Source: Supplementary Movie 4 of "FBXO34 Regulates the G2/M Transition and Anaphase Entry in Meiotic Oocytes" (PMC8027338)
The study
The authors deplete FBXO34 with a morpholino or overexpress it by mRNA injection in oocytes from 6–8-week-old ICR mice, and test what it does in meiotic maturation. F-box proteins are the substrate-binding adaptors of SCF ubiquitin ligases.

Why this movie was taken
It shows the FBXO34-overexpression condition; a separate movie shows a control oocyte. The oocyte was injected with mRNAs, incubated for 4 h, then released into M2 medium for confocal live imaging. MAP4-eGFP (green) labels the spindle and H2B-mCherry (red) labels the chromosomes; overlap looks yellow. Single panel: one oocyte in a 3D rendering with a grey transmitted-light-like background and axes in µm. The figure legend gives one image every 30 min; the printed clock runs from 0:00 to 13:30 h, so many video frames may be repeated or interpolated. Scale bar 20 µm.

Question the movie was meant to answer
How do the spindle and chromosomes behave over time in an oocyte with excess FBXO34?

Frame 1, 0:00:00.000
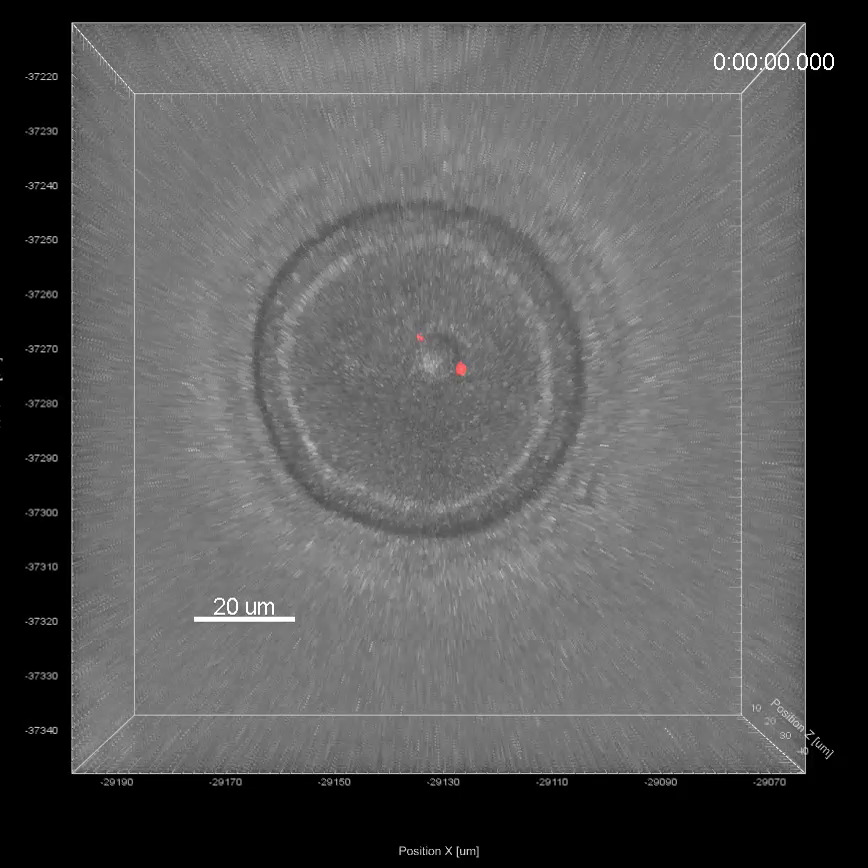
This is a fully grown mouse oocyte, a large cell inside its zona pellucida, still at or close to prophase I arrest. H2B-mCherry marks two compact chromatin foci, one larger than the other, at the edge of a rounded central structure about 8 µm across. That structure is probably the nucleolus, with condensed chromatin against it inside the germinal vesicle, although the nuclear envelope cannot be resolved. Dimmer chromatin may fall below the display threshold, so the foci should not be counted as chromosomes. MAP4-eGFP shows no spindle or microtubule asters, and there is no polar body, which fits a cell that has not begun M phase.

Normally, high cAMP and PKA hold CDK1–cyclin B inactive. Once that brake lifts, CDK1 activation dissolves the germinal vesicle, and acentriolar microtubule-organising centres build a bipolar spindle. Chromosomes align, the spindle moves to the cortex, and once the assembly checkpoint is satisfied APC/C destroys cyclin B1 and securin, so homologues separate and a small polar body is extruded.

Extra FBXO34 could make SCF destroy a regulator too early or too thoroughly. The movie asks whether this cell resumes meiosis, builds and aligns its spindle, and then passes or stalls before anaphase I.

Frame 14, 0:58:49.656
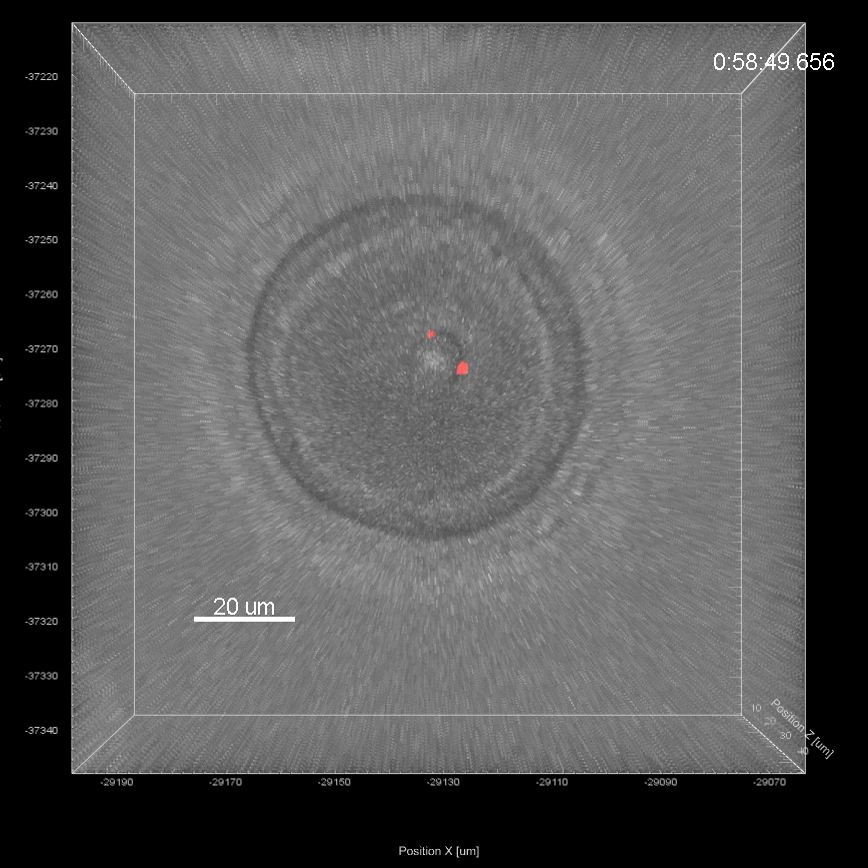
The oocyte still appears to be in prophase I after almost an hour in M2. The nucleolus-like body keeps its round outline, and the two H2B-mCherry foci remain at its edge. Nucleoli normally disappear around germinal vesicle breakdown, so their persistence argues that the nucleus is intact. A faint arc about 12 µm from the nucleolar centre may be the nuclear envelope, but it is too weak to settle this.

The smaller focus moves about 2 µm along the nucleolar rim while the larger one stays almost in place. This is probably a slight turn of the nucleus or nucleolus, though a concurrent focus change could contribute. The chromatin is neither dispersing nor gathering into a chromosome mass.

MAP4-eGFP still shows no microtubule assembly. CDK1 is probably still below its M-phase threshold. Mouse oocytes commonly need one to two hours after release for breakdown, so this is not yet evidence that excess FBXO34 delays entry.

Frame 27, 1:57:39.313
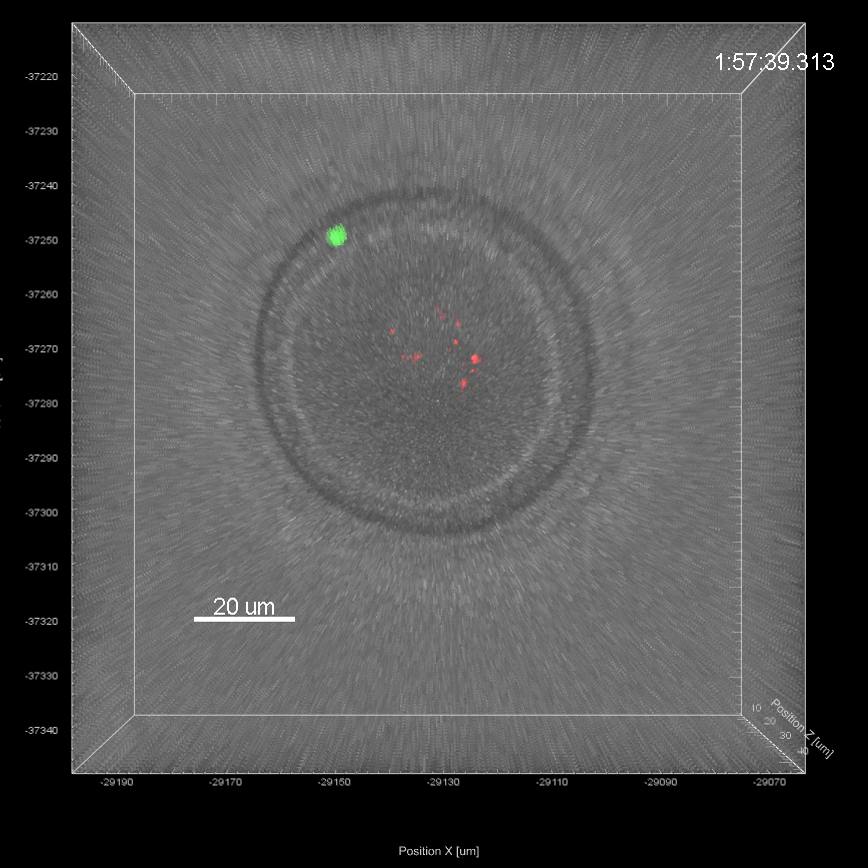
The oocyte has probably resumed meiosis. The nucleolus-like body is still present at 1:17, when a third, faint H2B-mCherry focus lies beside it, but it is gone by 1:30, and the foci have given way to about eight to ten smaller ones across some 16 µm. Losing the nucleolus as chromatin redistributes fits germinal vesicle breakdown, with CDK1 condensing chromosomes and disassembling nucleolus and envelope. Entry at this time is within the usual range, so excess FBXO34 has not prevented it here. Thresholding still rules out counting bivalents.

MAP4-eGFP now marks a rounded body about 4 µm across at the cell's edge, centred some 2–3 µm inside the outline that is most likely the oocyte surface. It is probably a microtubule aster around an organising centre in the cortical cytoplasm, although labelled material just outside the cell cannot be excluded in this view; it contains no visible chromatin and is too early to be a polar body. No MAP4 signal surrounds the chromosomes, so any microtubules there remain below display.

The unchanged pattern to 1:58 probably reflects held 30-minute images, not a biological pause.

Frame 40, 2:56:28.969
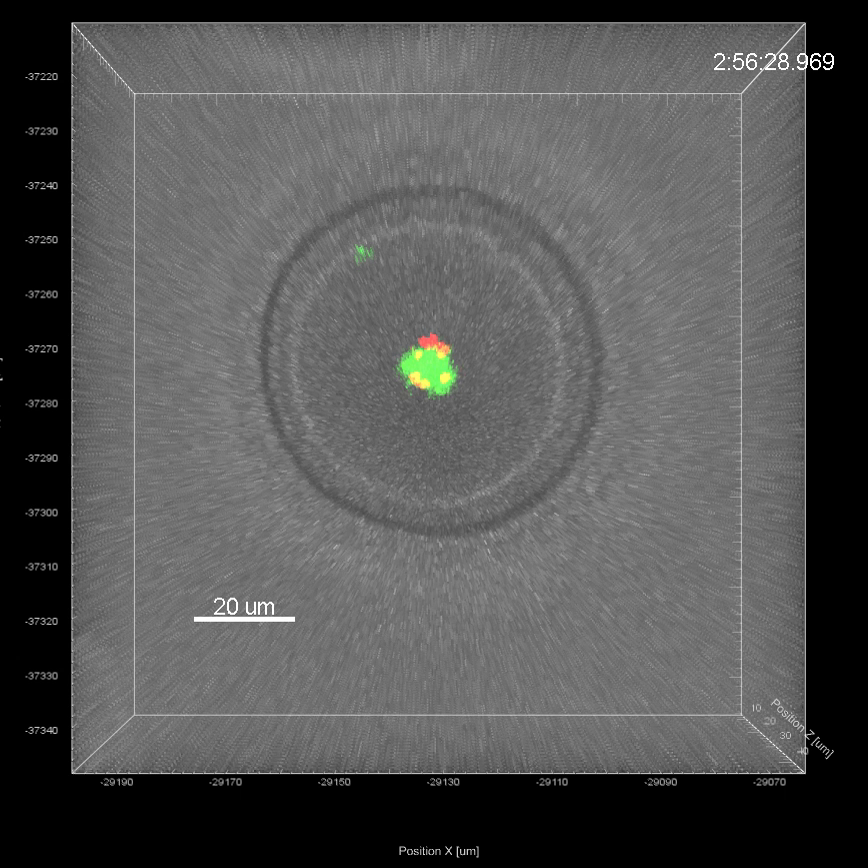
The oocyte is now in early prometaphase I and is assembling its spindle around the chromosomes. MAP4-eGFP first marks an irregular microtubule mass with short projections at about 2:02, which by 2:34 has become a compact ball roughly 10–11 µm across. This abrupt assembly strengthens the case for nuclear envelope breakdown, which would let cytoplasmic tubulin and microtubule-organising centres meet chromatin-generated Ran-GTP.

H2B-mCherry-marked chromosomes gather from a loose scatter onto this ball, many apparently around its margin and some clustered beyond one side. In other mouse oocytes, chromosomes similarly occupy the surface of an early microtubule ball before congressing. This one shows no clear poles or metaphase plate, which is normal for this stage, so excess FBXO34 has not blocked microtubule nucleation.

The peripheral MAP4 body shifts about 4–5 µm inward relative to the cell, then fades as the ball consolidates. This favours a microtubule aster within the cytoplasm over material outside the cell; cytoplasmic organising centres are moved by dynein in other mouse oocytes (PMC4501430). A change of depth could also dim it.

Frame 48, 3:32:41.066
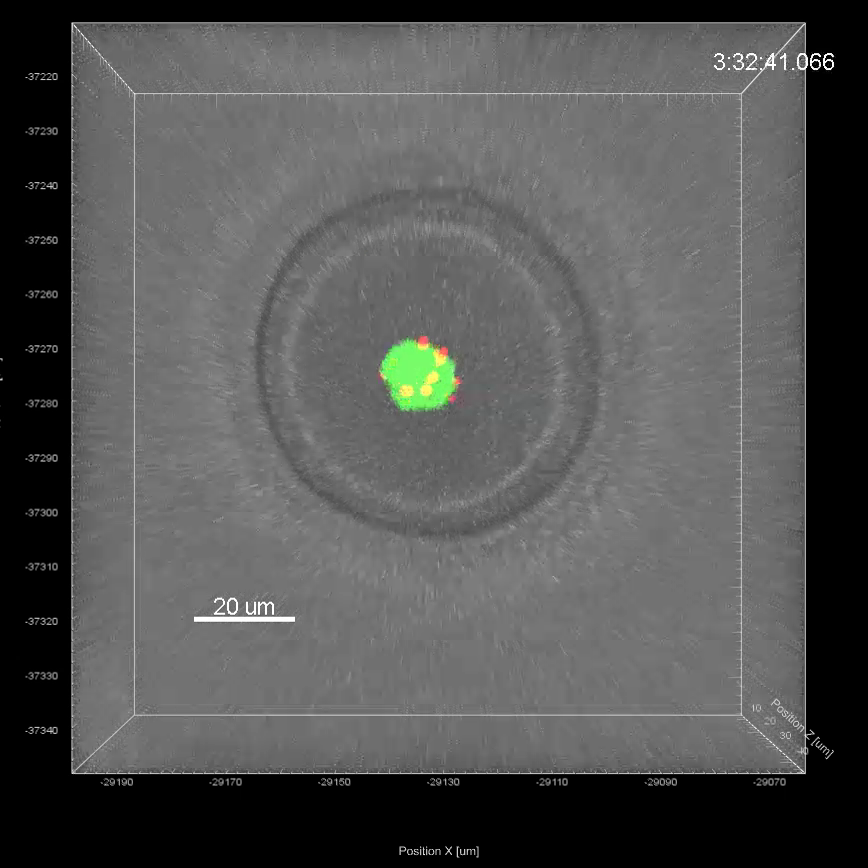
The oocyte is enlarging its prometaphase I microtubule ball and spreading its chromosomes over it, but has not yet made the spindle bipolar. The MAP4-eGFP mass widens from about 11 µm to about 14 µm by 3:01, then fills out to roughly 15 by 14 µm. Net polymerisation probably drives this growth, with acentriolar organising centres and Ran-GTP around chromatin nucleating microtubules, although accumulating MAP4 on existing microtubules could also enlarge the displayed mass.

The H2B-mCherry cluster beyond one side breaks up by 3:01, and separate foci then lie across the ball and protrude from its rim. Microtubule pushing and motors on chromosome arms probably spread the bivalents over the surface. In other mouse oocytes, this precedes their arrangement into an equatorial belt; no belt or plate is visible here.

The ball stays near the cell centre, so migration has not started. The peripheral MAP4 body is gone by 3:01, without visibly travelling to the ball; it may have disassembled. Excess FBXO34 causes no evident defect so far.

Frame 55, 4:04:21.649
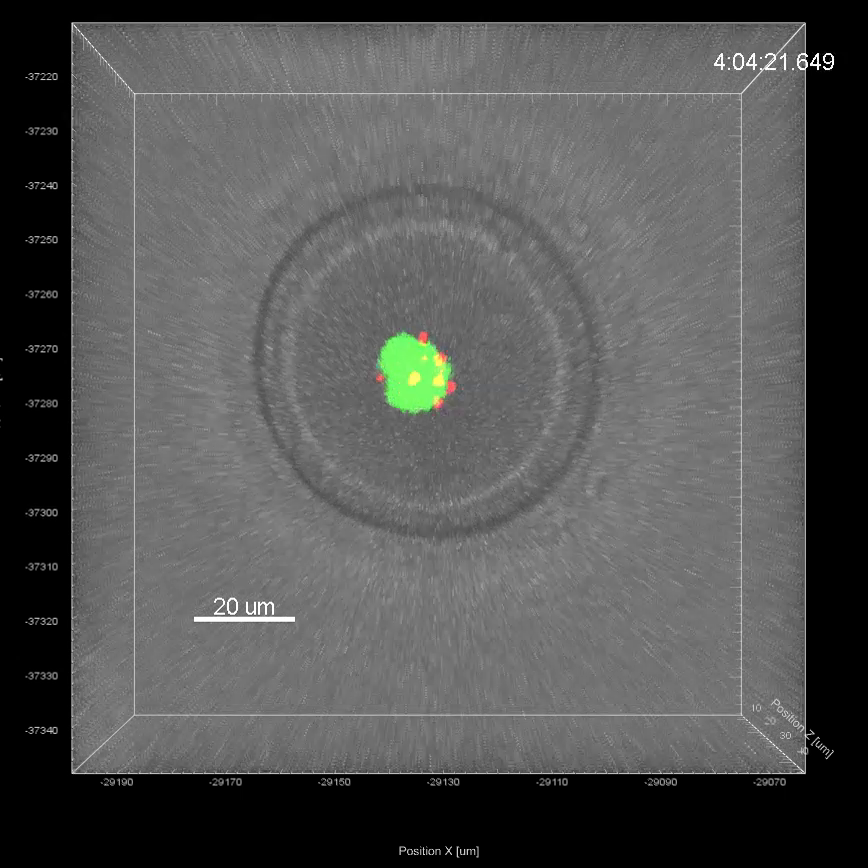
The oocyte is probably beginning to turn its microtubule ball into a bipolar spindle. At the 4:04 update, the MAP4-eGFP mass has lengthened slightly to about 16 µm and narrowed at a shallow waist, leaving two broad lobes. Kinesin-5 sliding antiparallel microtubules apart and sorting of acentriolar organising centres toward opposite ends typically drive this step in mouse oocytes. The lobes remain blunt, so poles are not established, and a turn of an uneven ball could produce part of this outline.

Several H2B-mCherry foci now lie across the waist, including one at its indentation, whereas two foci near one end of the ball are no longer there. This could be early congression toward a future equator, but other bivalents remain spread along one flank and there is no plate. The mass stays central. Spindle assembly is therefore progressing despite excess FBXO34, at an ordinary pace for prometaphase I.

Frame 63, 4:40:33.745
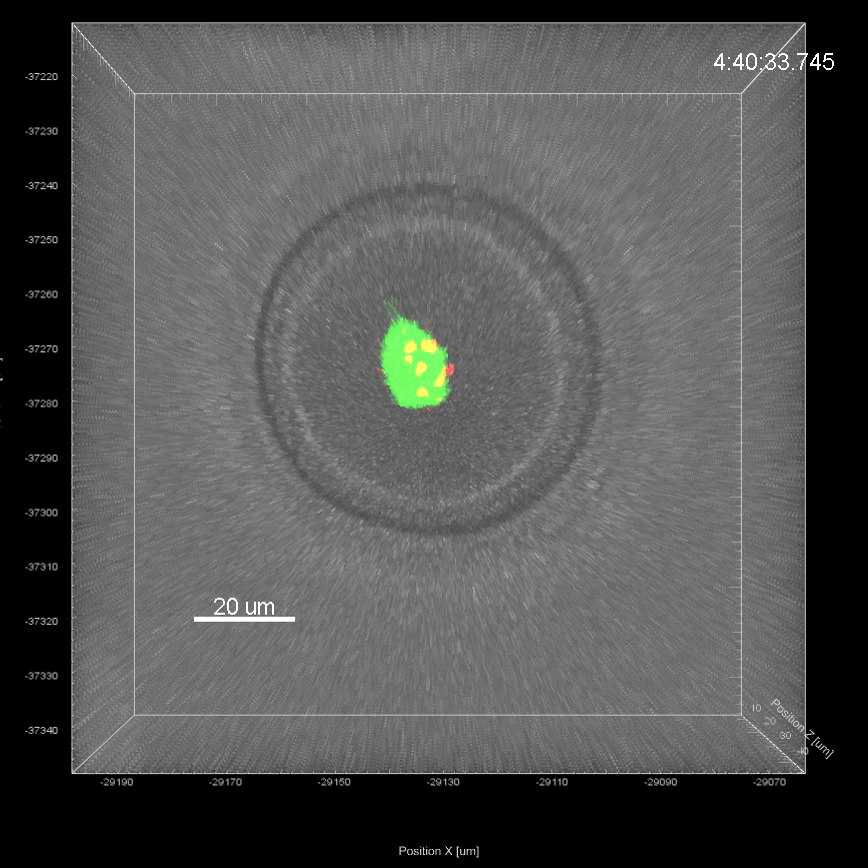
The oocyte is elongating its prometaphase I spindle and may be focusing a first pole. At the update between 4:27 and 4:36, the MAP4-eGFP mass reaches about 18 µm long at roughly constant width. It tapers at one end, where faint microtubule bundles project about 4 µm into the cytoplasm. The opposite end remains broad, so bipolarity is incomplete. Dynein, NuMA and clustering organising centres probably gather microtubule ends into the taper, although a small organising centre joining there could also produce the projections.

The waist I read as a dividing point has filled in, so it was probably a passing irregularity rather than a future equator.

More H2B-mCherry foci now overlie the microtubules and fewer protrude from the rim, but they stay spread along the length without forming a plate. Chromosome movement or rotation of the mass could explain this. The spindle extends mainly at its tapered end and remains near the cell centre, so this is not yet migration.

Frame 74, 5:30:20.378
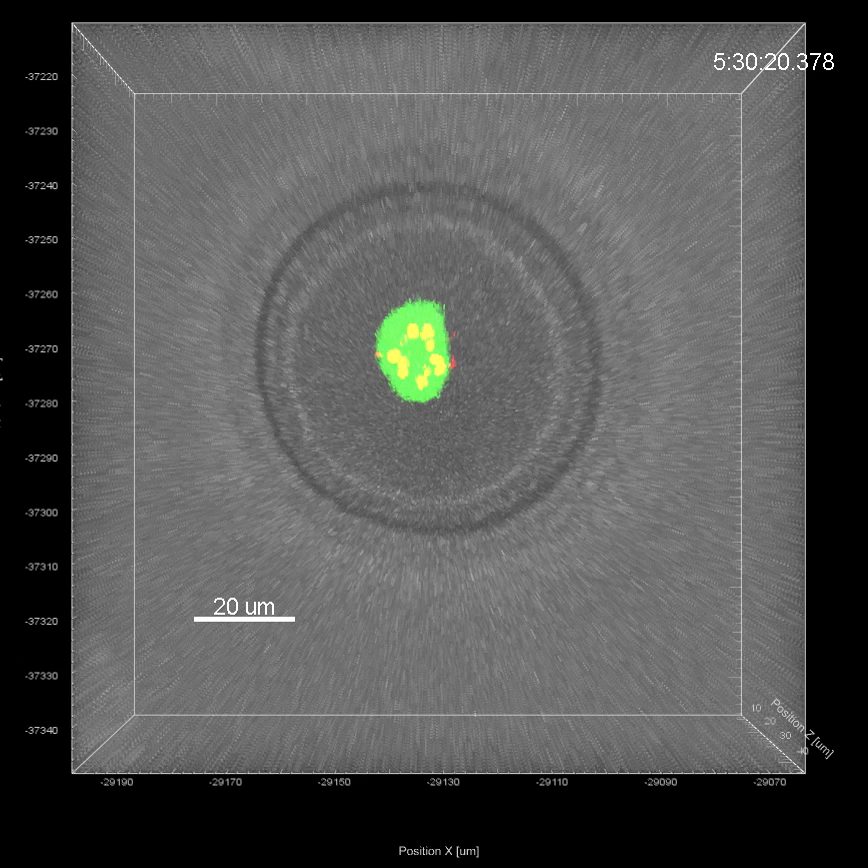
The oocyte remains in prometaphase I and may be gathering its bivalents into a prometaphase belt, a ring around the spindle's middle. At 5:07, H2B-mCherry foci are still scattered along the spindle's length. By 5:30 most form a rough ring about 12 µm across, around a chromosome-free centre and set back from both ends. In other mouse oocytes, microtubule pushing and chromokinesins on the arms bring bivalents into such a belt before they move inward to form a plate. If this is that belt, we are looking partly down the spindle axis. The scattered-to-ring change could therefore also reflect rotation, and foci at the rim do not fit the ring.

The MAP4-eGFP mass lengthens to about 20 µm by 5:07, then broadens to about 15 µm, so microtubules are probably still being added. The taper and projecting bundles are gone by 5:07 and both ends are blunt; the first pole I suggested was probably transient. The spindle stays near the cell centre, with no metaphase plate or clear effect of excess FBXO34.

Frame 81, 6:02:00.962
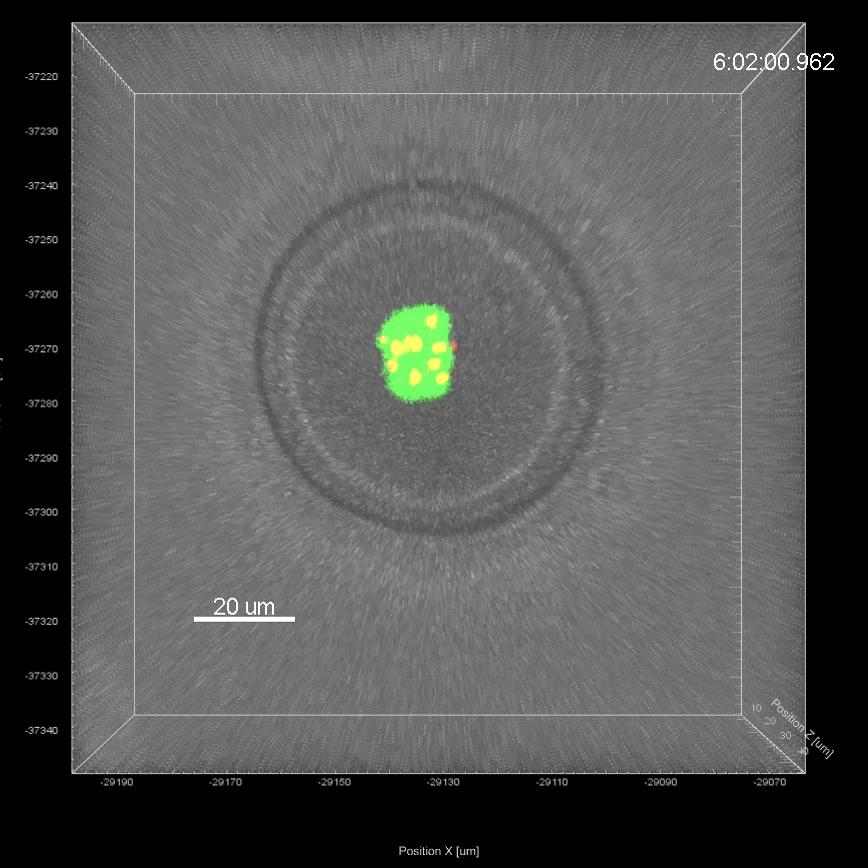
The oocyte is still in prometaphase I, with bivalents shifting on the spindle rather than settling at an equator. At the update between 5:53 and 6:02, the ring of H2B-mCherry foci breaks up. A pair of foci now lies across its formerly empty centre, another sits near one end of the spindle, and others remain along both flanks. The belt I suggested was therefore transient, or only a projection of scattered chromosomes. In other mouse oocytes, kinetochore attachments are unstable at this stage, so bivalents are repeatedly repositioned, though rotation could contribute here.

The MAP4-eGFP mass stays about 19–20 µm long, so net growth has probably slowed. Its narrower end becomes broad and squared, perhaps an early barrel shape, but neither end is a clear pole.

About 4.5 hours after probable nuclear breakdown, scattered bivalents are still ordinary: the control oocyte from the same study, on a clock said to start near breakdown, is also unaligned at this time. The foci do not form two separating sets, so there is no sign of anaphase, and the spindle remains central.

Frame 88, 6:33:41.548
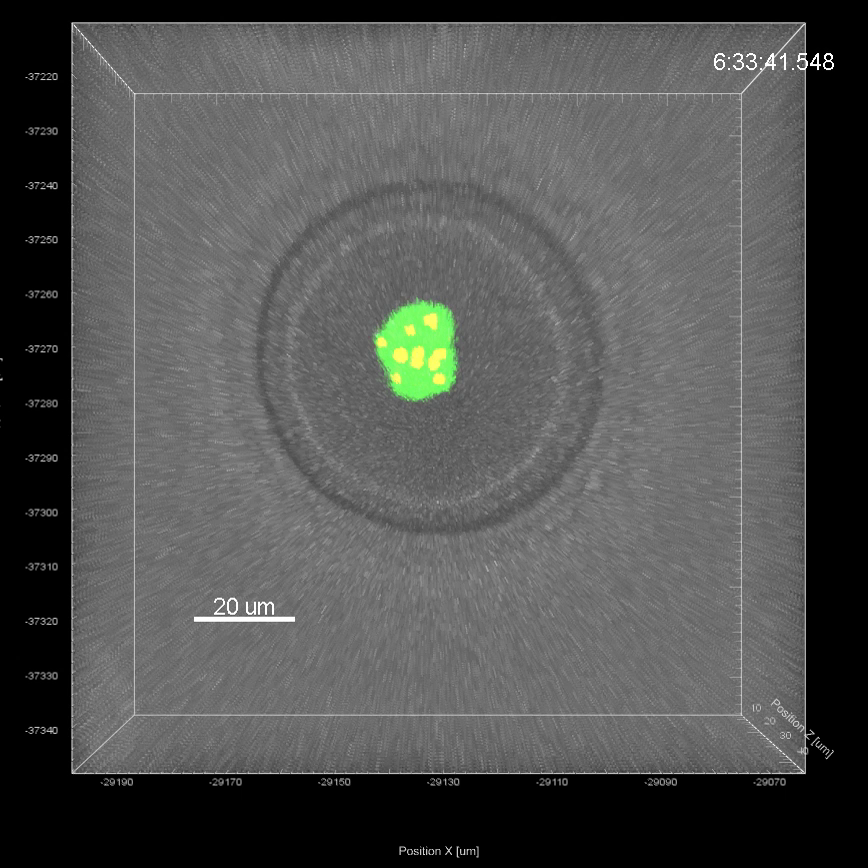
The oocyte is still in prometaphase I, and some of its bivalents may be starting to congress. At the update between 6:29 and 6:33, three H2B-mCherry groups form a row about 10 µm long across the spindle, and the focus that protruded from one flank is no longer visible there. Kinetochore motors such as CENP-E and chromokinesins on the arms could draw bivalents toward an equator in this way. However, about five foci remain outside the row, toward both ends, so this is not a metaphase plate. The earlier ring did not last, and rotation could produce this row too.

The MAP4-eGFP spindle stays about 19–20 µm long and 15–16 µm wide, so net microtubule growth has probably levelled off. The squared end I suggested might be an early barrel is now rounded and the other end narrower, with no focused poles.

About five hours after probable nuclear breakdown, such scattered bivalents would be expected to keep the assembly checkpoint active and APC/C restrained. Excess FBXO34 has not forced premature anaphase, and the spindle remains central.

